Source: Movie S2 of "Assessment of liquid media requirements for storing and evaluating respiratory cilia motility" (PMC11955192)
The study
The author cuts tracheas from adult C57/BL6 mice into small pieces, keeps them in one of eight common liquid media for up to 12 hours at 4 °C or room temperature, and measures cilia motility and the fluid flow the cilia generate.

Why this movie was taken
It gives one representative sample per medium after 12 hours of storage at 4 °C, all without fetal bovine serum. Samples were mounted in the same medium and imaged at 37 °C by differential interference contrast microscopy (63x oil objective); there is no fluorescent marker. Eight labelled panels in two columns, top to bottom: left Saline, HBSS, M199, MEM; right DPBS, RPMI, DMEM, L15. Particles in the media are 0.50 µm microspheres added to track flow. The study recorded both 1 s movies at about 300 fps and 10 s movies at 30 fps; which was used here is not stated, and no clock is printed. Scale bar 10 µm (L15 panel).

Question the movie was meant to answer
After 12 hours of cold storage, how do cilia and the nearby microspheres move in each medium?

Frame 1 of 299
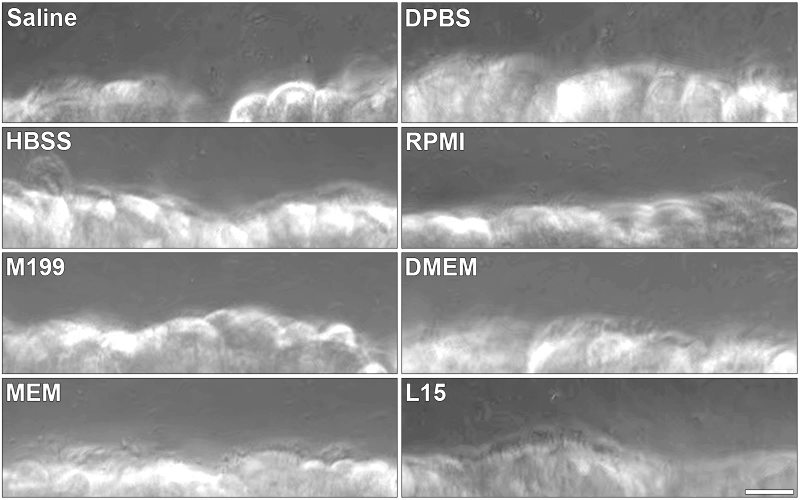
The airway lining is seen edge-on in eight pieces of mouse trachea, with multiciliated cells sending cilia from their apical surfaces into the medium, normally among secretory cells without motile cilia. From other work, each cilium is a 9+2 axoneme in which dynein motors burn ATP to slide microtubule doublets. A fast effective stroke and a bent recovery stroke, repeated many times a second at 37 °C and slightly offset between neighbours, push fluid along the surface and in life clear mucus from the airway. Cooling slows dynein and metabolism; rewarming tests whether the cells kept their ATP supply, ion balance and pH. The media challenge these differently: saline offers neither buffer nor nutrients, whereas L15 is designed to hold pH without added CO2.

After 12 cold hours, the epithelium still carries cilia in several samples, most clearly as a fringe over the L15 crest and along MEM, RPMI and DMEM. Smooth domes bulge in saline and M199, and a rounded body sits above the HBSS surface; these may be nonciliated cells, swelling or blebbing, or cells being shed. One frame cannot show beating, so motility and microsphere transport remain open, and one sample per medium cannot rank the media.

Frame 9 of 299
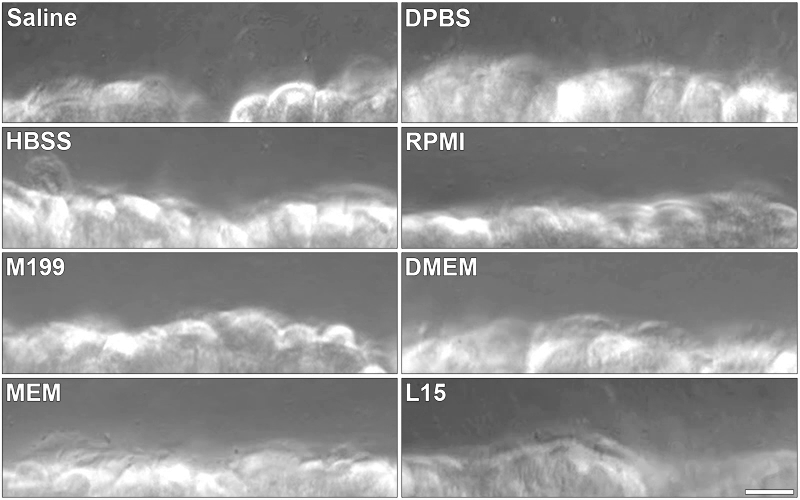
Multiciliated cells are beating after 12 h in the cold, so in most of these media their axonemal dyneins still have usable ATP once rewarmed. The clearest case is L15, where the upright fringe on the crest has swept into long, bent streaks lying over the crest and one flank. The cilia in DMEM and MEM also change posture while the cell bodies beneath hold their outlines, which argues against whole-tissue drift. Neighbouring cilia lean together, as expected if they are mechanically and hydrodynamically coupled, but this short stretch does not establish a metachronal wave.

The filmy layer over HBSS shifts too, while its rounded body stays attached, and a thin film along the M199 crest changes from frame to frame over domes that hold still. Saline is the exception: its domes and the streaks beside them barely change, and only a small patch on one neighbouring cell shimmers, so most cilia there have probably stopped. Beat frequency cannot be read: eight frames could span part of one stroke at 300 fps or several at 30 fps.

Fluid is already moving. Microspheres travel along the DPBS tissue at about 0.4 µm per frame and a particle passes above HBSS at nearly 2 µm per frame in the same sense, which fits ciliary pumping, whereas those in saline only jiggle in place.

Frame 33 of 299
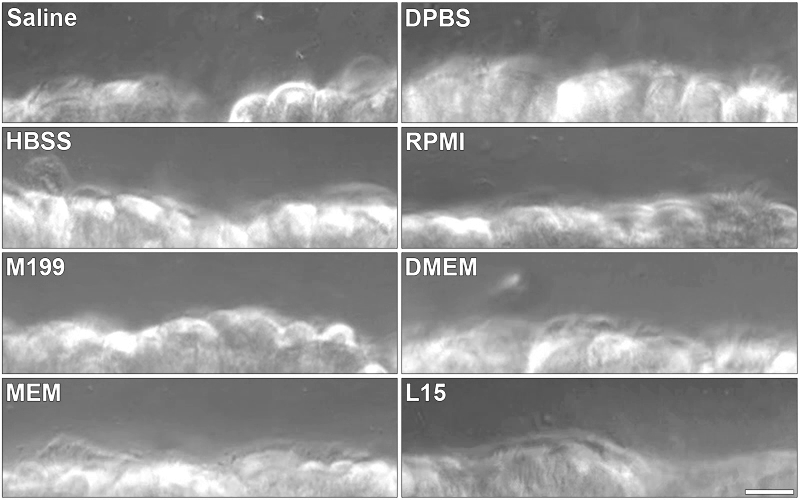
Multiciliated cells in L15 are cycling their cilia, not just bending them once: from lying over the crest they rise into a ragged fringe, flatten, rise and flatten again. This return to the same postures supports dynein-driven beating with an effective and a recovery stroke, though which phase is which is not clear. Whole tufts rise and fall roughly together, so neighbouring cilia remain coordinated. The cilia in DMEM and MEM also keep changing shape, lifting into peaks and lowering, over nearly stationary cell bodies.

DPBS cells beat as well: short cilia over the first crest and the end cells change outline in every frame while the cell bodies hold still. Microspheres above them move steadily along the tissue at roughly 0.6 µm per frame, and RPMI microspheres go the same way a little faster, so two quite different media both support directed flow. In DMEM, a blurred body enters the fluid well above the cilia, travels along the epithelium and sharpens as it nears focus. It looks too large for a single in-focus microsphere, so it may be debris or a clump. The cilia probably help carry it, but one body cannot exclude bulk drift.

The M199 domes hold their shape beneath a moving film. In saline both the domes and the neighbouring streaks stay fixed, and microspheres wander without net travel. Without a known frame rate, neither beat frequency nor flow speed in real time can be assigned.

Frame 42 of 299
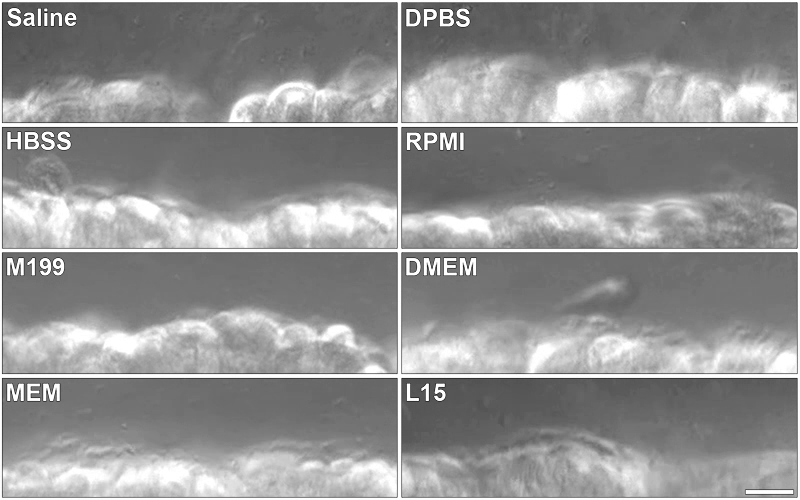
Multiciliated cells in L15 and DMEM now appear to be moving fluid as well as beating. In DMEM the large body advances about 20 µm along the epithelium while the cell bodies stay put, with an oblique tail trailing toward the cilia. It is probably debris or a strand tilted through focus. A small particle above the L15 crest travels at a similar pace, roughly 2-3 µm per frame, then disappears from view. Transport beside active cilia fits ciliary pumping, although bulk drift remains possible.

I would revise my earlier view that frame rate left speed open. The L15 cilia lift off the crest and lie down again within about three frames. At 300 fps that would mean roughly 100 beats per second, far above known airway rates, so about 30 fps is likelier, putting transport near 70-80 µm/s. Beat frequency remains unsafe to read, because this sampling could alias the stroke.

MEM cilia keep reshaping, whereas the saline and M199 domes stay fixed.

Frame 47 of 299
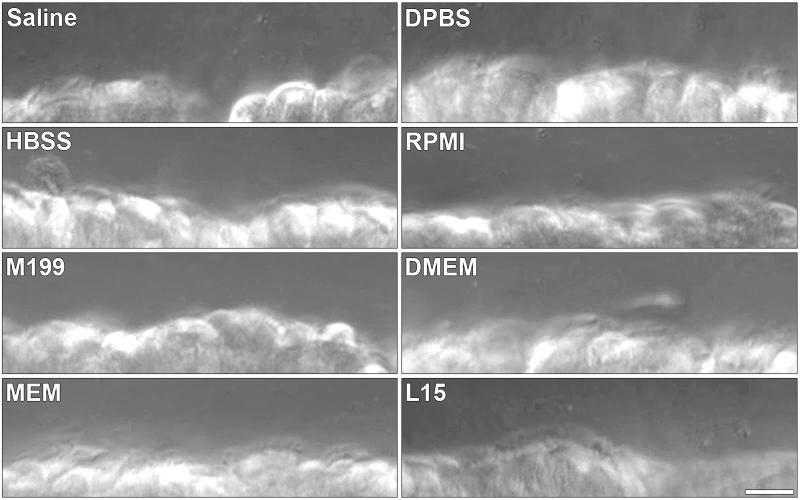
The L15 cilia keep beating, and the fluid keeps moving past the DMEM epithelium. Over the L15 crest, arcs of aligned cilia come and go between more ragged fringes on nearly successive frames, but arcs two frames apart stand at different heights, so the cilia are not returning to one posture at a fixed two-frame interval. In similar preparations mouse tracheal cilia generally beat near 20 Hz (PMC12566158), faster than the 15 Hz that about 30 fps can resolve, so the apparent cycle is probably aliased and the true frequency cannot be read.

In DMEM, the tailed body travels about 11 µm along the epithelium and settles roughly 3 µm toward the cilia while its tail levels out. It is probably being turned by fluid that moves unevenly along its length, although tilt through depth could look similar. Small particles above RPMI move the same way at less than half that pace, suggesting weaker flow at their height. Particles above the saline domes only jiggle about one spot, as in Brownian motion, which fits the fixed cilia-like streaks below them: I see no pumping there.

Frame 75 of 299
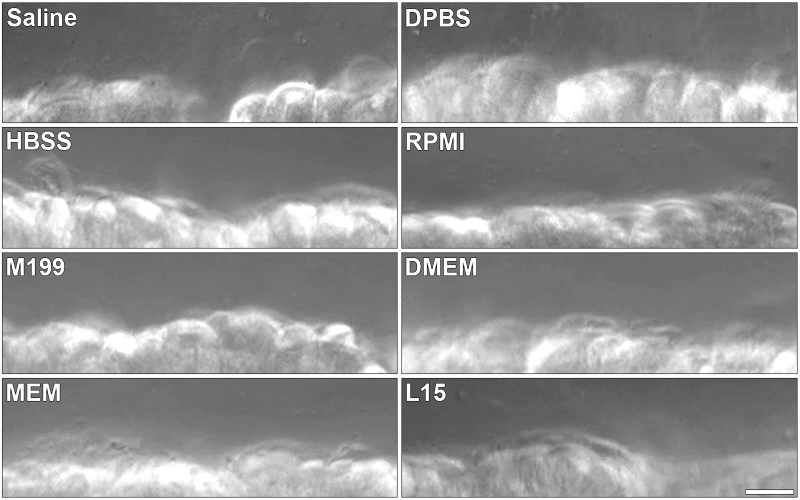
The DMEM cilia keep beating, lifting into a curled tuft and settling again over still cell bodies, but the body they probably help carry slows after passing the crest. It goes from about 2 µm per frame to roughly 1, bends upward into a hook and fades as it leaves focus. Bulk drift alone would not easily explain that slowing; more likely the body is moving into weaker flow away from the pumping cilia, or turning out of the focal plane. Its bending suggests something soft, perhaps a mucus strand, although rotation could look similar.

L15 cilia still switch between smooth arcs and a ragged fringe, and MEM tufts rise and fall. The HBSS film also lifts and flattens around its fixed rounded body, so it is probably beating cilia. In saline, the streaks beside the domes keep one posture throughout, so if they are cilia they have stopped. The only rapid change there is the shimmer of the small patch on one neighbouring cell, probably a few surviving cilia beating weakly or out of focus.

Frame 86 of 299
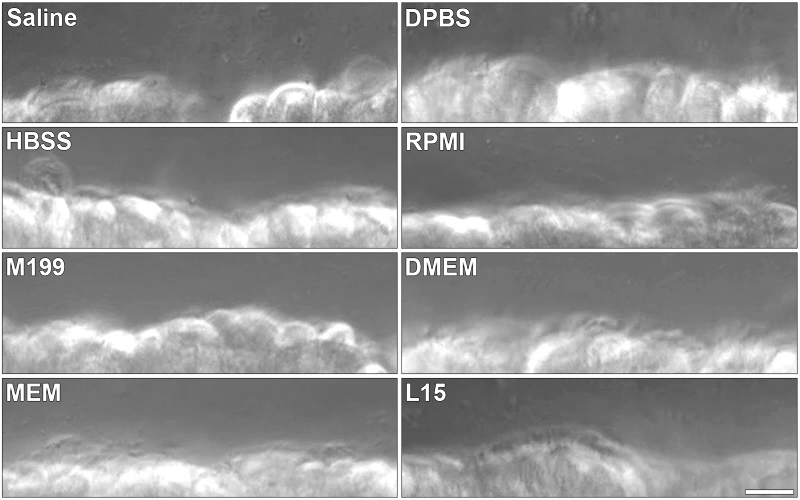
Multiciliated cells keep beating in L15 and DMEM, and the L15 rhythm has no readable period. L15 cilia two frames apart often differ, from a smooth arc to a ragged fringe to a blurred layer, so the true period is probably not a whole number of frames and the sampled phase drifts. The DMEM tuft lifts, curls and settles over still cell bodies.

RPMI cilia also sweep, with their fringe changing lean at the far crest. In DPBS, fine projections along the domes keep changing outline while the cells hold still, and microspheres above them continue along the tissue at about 0.6 µm per frame, so these cilia are doing useful work even though each stroke looks small.

The HBSS body stays attached and keeps its rounded outline, shifting by well under a micrometre with only a faint shimmer inside it. Cilia beating hard around it therefore barely rock it, which suggests a firm attachment to the epithelium. The M199 domes hold still beneath their moving film.

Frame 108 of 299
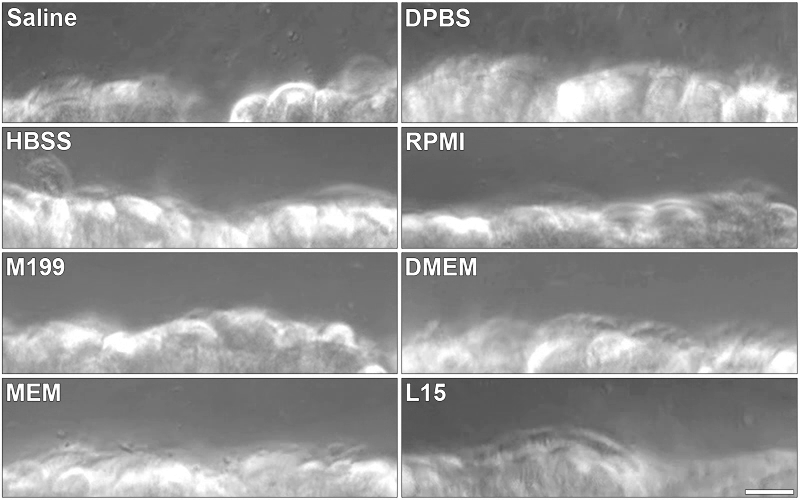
The L15 multiciliated cells keep beating and appear to drive fluid over the crest and partway down its flank. A streak-like particle moves about 9 µm in three frames, close to the earlier pace. What looks like the same particle then lies lower beside the flank, which suggests the flow follows the tissue contour rather than drifting straight past. A particle beside the flank then continues at about 2 µm per frame without sinking further. The first object is not visible throughout, so linking the two is tentative.

The DMEM tuft changes from a curl to a smooth arc and then a ragged layer over still cell bodies, consistent with continuing stroke cycles. The DPBS projections stand as a clearer fringe over the end cells, and microspheres still stream past them. The HBSS film lifts over the far crest, while its attached body stays put.

Saline microspheres are now easier to see, and they wander about fixed points with no net travel. That is what beads do in still fluid, so I find no ciliary pumping in this sample. In M199 the surface film softens and changes outline over stable domes, and a few particles drift past it at about 0.3-0.4 µm per frame.

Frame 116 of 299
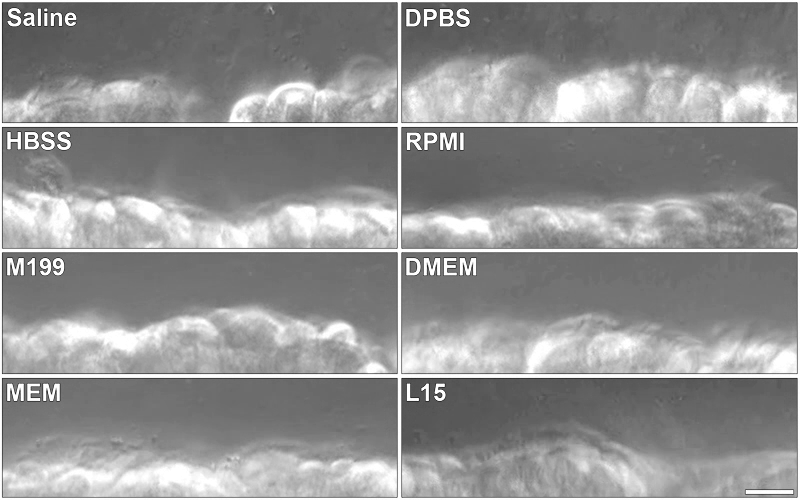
Multiciliated cells in M199 are beating, so this sample kept dynein activity through cold storage. A thin layer stands off the near side of the crest, lies down within a few frames, and gives way to a hazy fringe over neighbouring cells, while the domes beneath hold their outlines. The stroke looks small or poorly focused, but particles drift past at about 0.4 µm per frame in the same sense as in the other active samples, so some of this motion is probably being turned into flow.

In HBSS, cilia along the slope repeatedly lift and lie down toward the dip. L15 cilia still alternate between smooth arcs and a ragged layer at uneven spacing, so their frequency remains unreadable.

MEM cilia also keep reshaping, yet a small granular cluster between two tufts stays nearly in place. It is probably microspheres held by mucus or ciliary tips, so beating need not clear every particle. High above the saline tissue, a clump only jiggles about one position, consistent with still fluid.

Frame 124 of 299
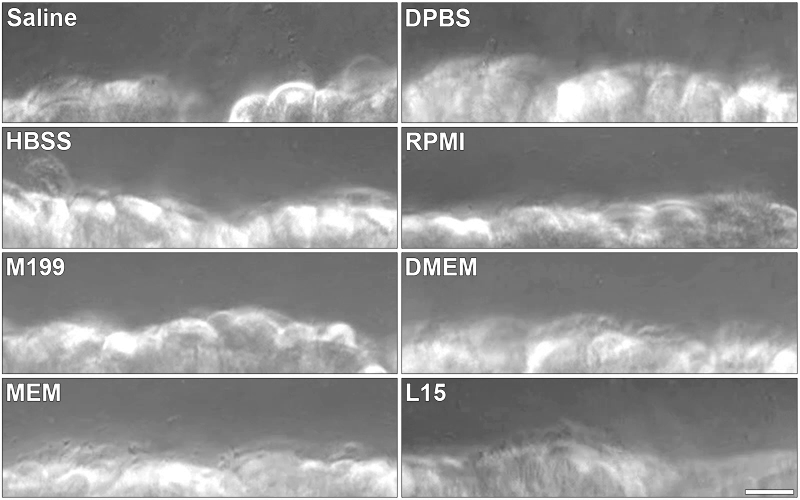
Dynein-driven beating continues in several samples, with no sign that rewarmed cilia are running down over this stretch. In DMEM, the activity extends beyond the crest: neighbouring cells on its near side raise a straight, oblique tuft that is lost and raised again within a few frames, while the crest cilia pass through arched, curled and ragged postures. The tuft returns over the same cells, so those neighbours are beating too, partly out of focus. The two patches differ in posture at the same moment, which fits a phase offset but does not establish a metachronal wave.

L15 cilia go from smooth arcs to a ragged fringe, back to arcs, then to a raised, uneven fringe, again without a regular frame interval. In RPMI, the peaked fringe at the far crest lowers.

MEM cilia form a brief curl over the far cells. The granular cluster between the tufts changes its arrangement and sharpness, but grains still rock in the same gap, so they are probably retained there rather than washed away. The saline domes remain fixed.

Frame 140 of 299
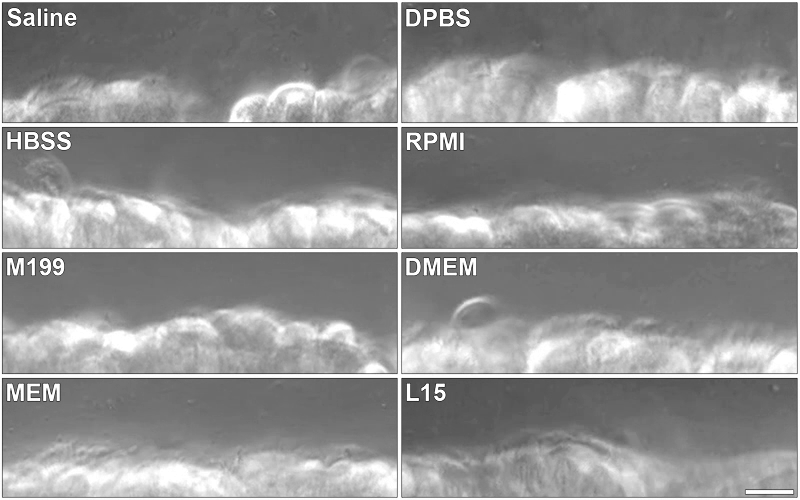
Multiciliated cells in L15 and DMEM keep driving a directed current, now carrying fresh objects past two different epithelia. In DMEM, a second large body enters as a blur, then sharpens into a rounded, rimmed shape about 9 µm wide. It travels roughly 11 µm toward the crest in three frames and settles about 3 µm toward the cilia, while the cells beneath hold position. Its size and smooth edge suggest a shed cell or detached bleb rather than a microsphere; folded mucus is also possible.

In L15, one particle approaches the crest at about 2-3 µm per frame and is lost from view as it meets the rising ciliary fringe. Another, already beyond the crest and well above it, travels about 19 µm in nine frames along a nearly level path. The steady pace of about 2 µm per frame well away from the surface suggests that the current extends more than 10 µm above the cilia, although drift cannot be excluded.

L15 cilia still alternate between ragged fringes and smooth arcs, and DMEM cells beyond the crest also show an oblique, changing fringe. The saline domes remain fixed.

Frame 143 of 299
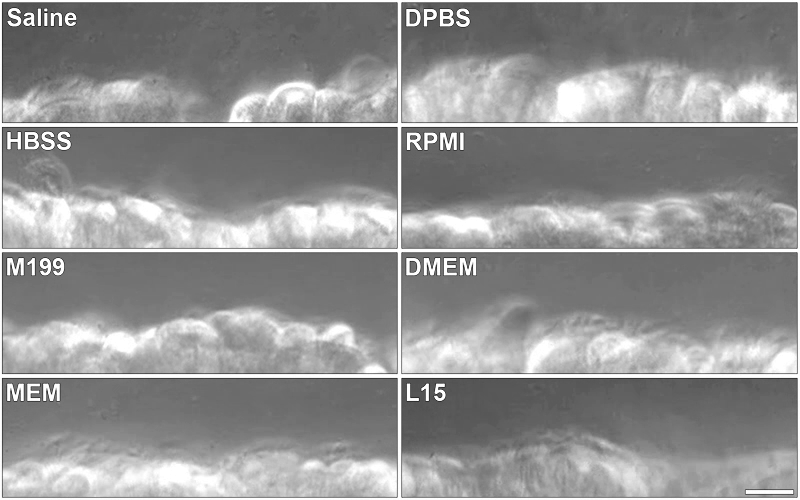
Beating cilia in DMEM probably keep carrying the second large body along the epithelium. It advances another 9 µm or so toward the crest in three frames, close to 3 µm per frame and slightly slower than on its approach, while the cells beneath stay put. It no longer settles but travels roughly parallel to the surface, so its earlier descent is weak evidence that fluid is drawn toward the cilia. Its crisp rim blurs, and it stretches into an oblique form with a smear trailing toward the tissue, much like the first tailed body. This makes a rigid rounded cell less likely than I suggested; a soft mucus fold or membrane remnant, sheared or rotating out of focus, fits better.

L15 cilia rise from smooth arcs into an upright fringe and lie down again within two frames, and the DMEM crest goes from curls to ragged streaks. In MEM, the far-side tuft curls, nearly flattens, then rises again, supporting repeated strokes there. The saline domes remain fixed.

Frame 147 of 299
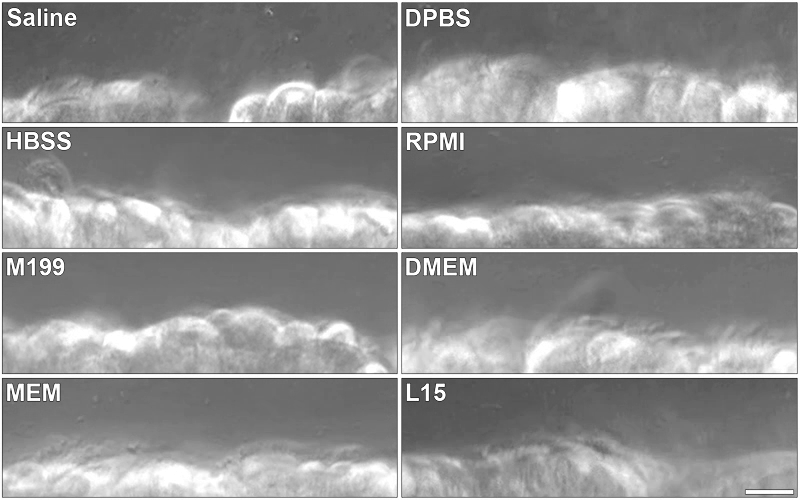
The beating DMEM epithelium probably carries the second large body up and over its crest. The body advances roughly 16 µm in four frames, closer to 4 µm per frame than the earlier 3, and rises about 3-4 µm while the cells beneath stay put. A path that bends with the tissue fits fluid following the contour, and the extra speed could reflect stronger flow above the crest cilia. Its rim sharpens into a bright hook, then smears into an oblique streak and fades, so the later positions are approximate; a soft fold turning through focus remains likely.

On the near side, the oblique tuft steepens while its tip shifts about 3-4 µm, then appears oblique again over the same cells. That fits a rooted tuft swinging through its stroke and supports the beating I inferred there.

L15 cilia pass from a smooth arc to a raised fringe that stays ragged for two or three frames. A particle high above the saline tissue barely moves, again giving no sign of flow there.

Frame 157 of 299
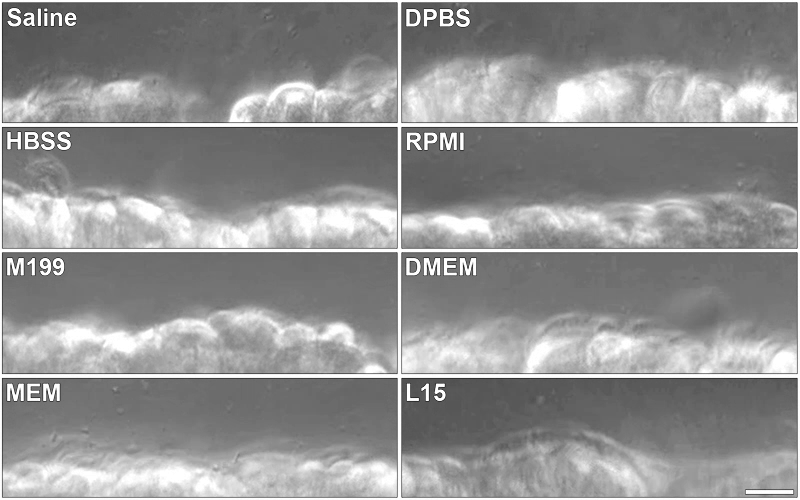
The beating DMEM epithelium probably still carries the second large body, now down beyond the crest, so its fading did not mean it had left. Over ten frames it covers about 20 µm along the surface and, late in that run, sinks roughly 3-4 µm above stationary cell bodies. Rising over the crest and then descending fits flow bending with the tissue. Its pace is about 2 µm per frame, half the burst I reported; the first body also slowed here, so flow may weaken beyond the crest, although that burst was measured on a changing, blurred outline and may be overstated.

DMEM crest cilia keep passing through arcs, loops and small raised tufts. L15 cilia rise into a ragged peak, then appear as smooth arcs in several successive views, again without a readable period. MEM grains are still caught in the gap between its tufts, supporting retention there. Saline domes remain fixed.

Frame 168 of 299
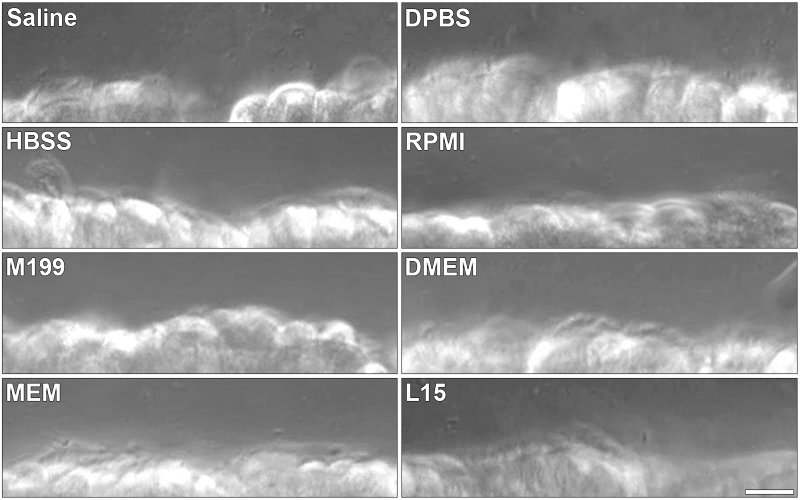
The L15 cilia are probably driving a current that bends around the tissue. A particle passes the crest and sinks beside the flank, covering about 12 µm in the last five frames, and its path steepens as it descends. It can be followed more continuously than the earlier pass, so the contour-following flow I called tentative is better supported, though settling may add to the descent. The cilia beneath still alternate between smooth arcs and ragged fringes.

In DMEM, the second body leaves at about 1.5-2 µm per frame, rising several micrometres away from the beating cells. So the descent I described beyond the crest was brief, and the idea that flow simply follows the tissue there is weaker. The body sharpens into a coherent oval about 11 by 7 µm and holds that form while tilted, so a shed cell or detached bleb again looks likelier than a soft mucus fold.

RPMI's far fringe lifts and lowers, and MEM tufts keep reshaping. The saline domes remain fixed.

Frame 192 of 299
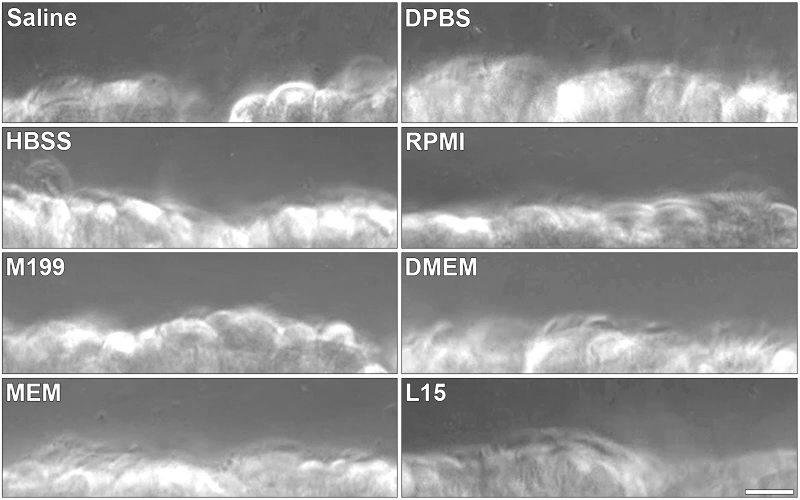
The multiciliated cells in DMEM keep beating now that both large bodies have gone, so the cilia are not simply being pushed about by passing debris. On the near side of the crest, an oblique tuft shows, disappears, returns more upright and finally leans over as curved streaks, always above the same stationary cells, as a rooted, beating tuft should. A fringe on cells beyond the crest is also distinct now, so activity spans several patches of this epithelium.

The L15 cilia pass from a ragged peak to raised and flattened arcs, with no sign of arrest. MEM's far cells again raise a brief curl, and RPMI's far fringe stands up. Microspheres keep streaming along the RPMI tissue at about 0.9 µm per frame and along DPBS at about 0.6, so flow also persists in these samples. The attached HBSS body hardly moves while a particle passes above it and on along the tissue at about 1.5 µm per frame. The saline domes remain fixed.

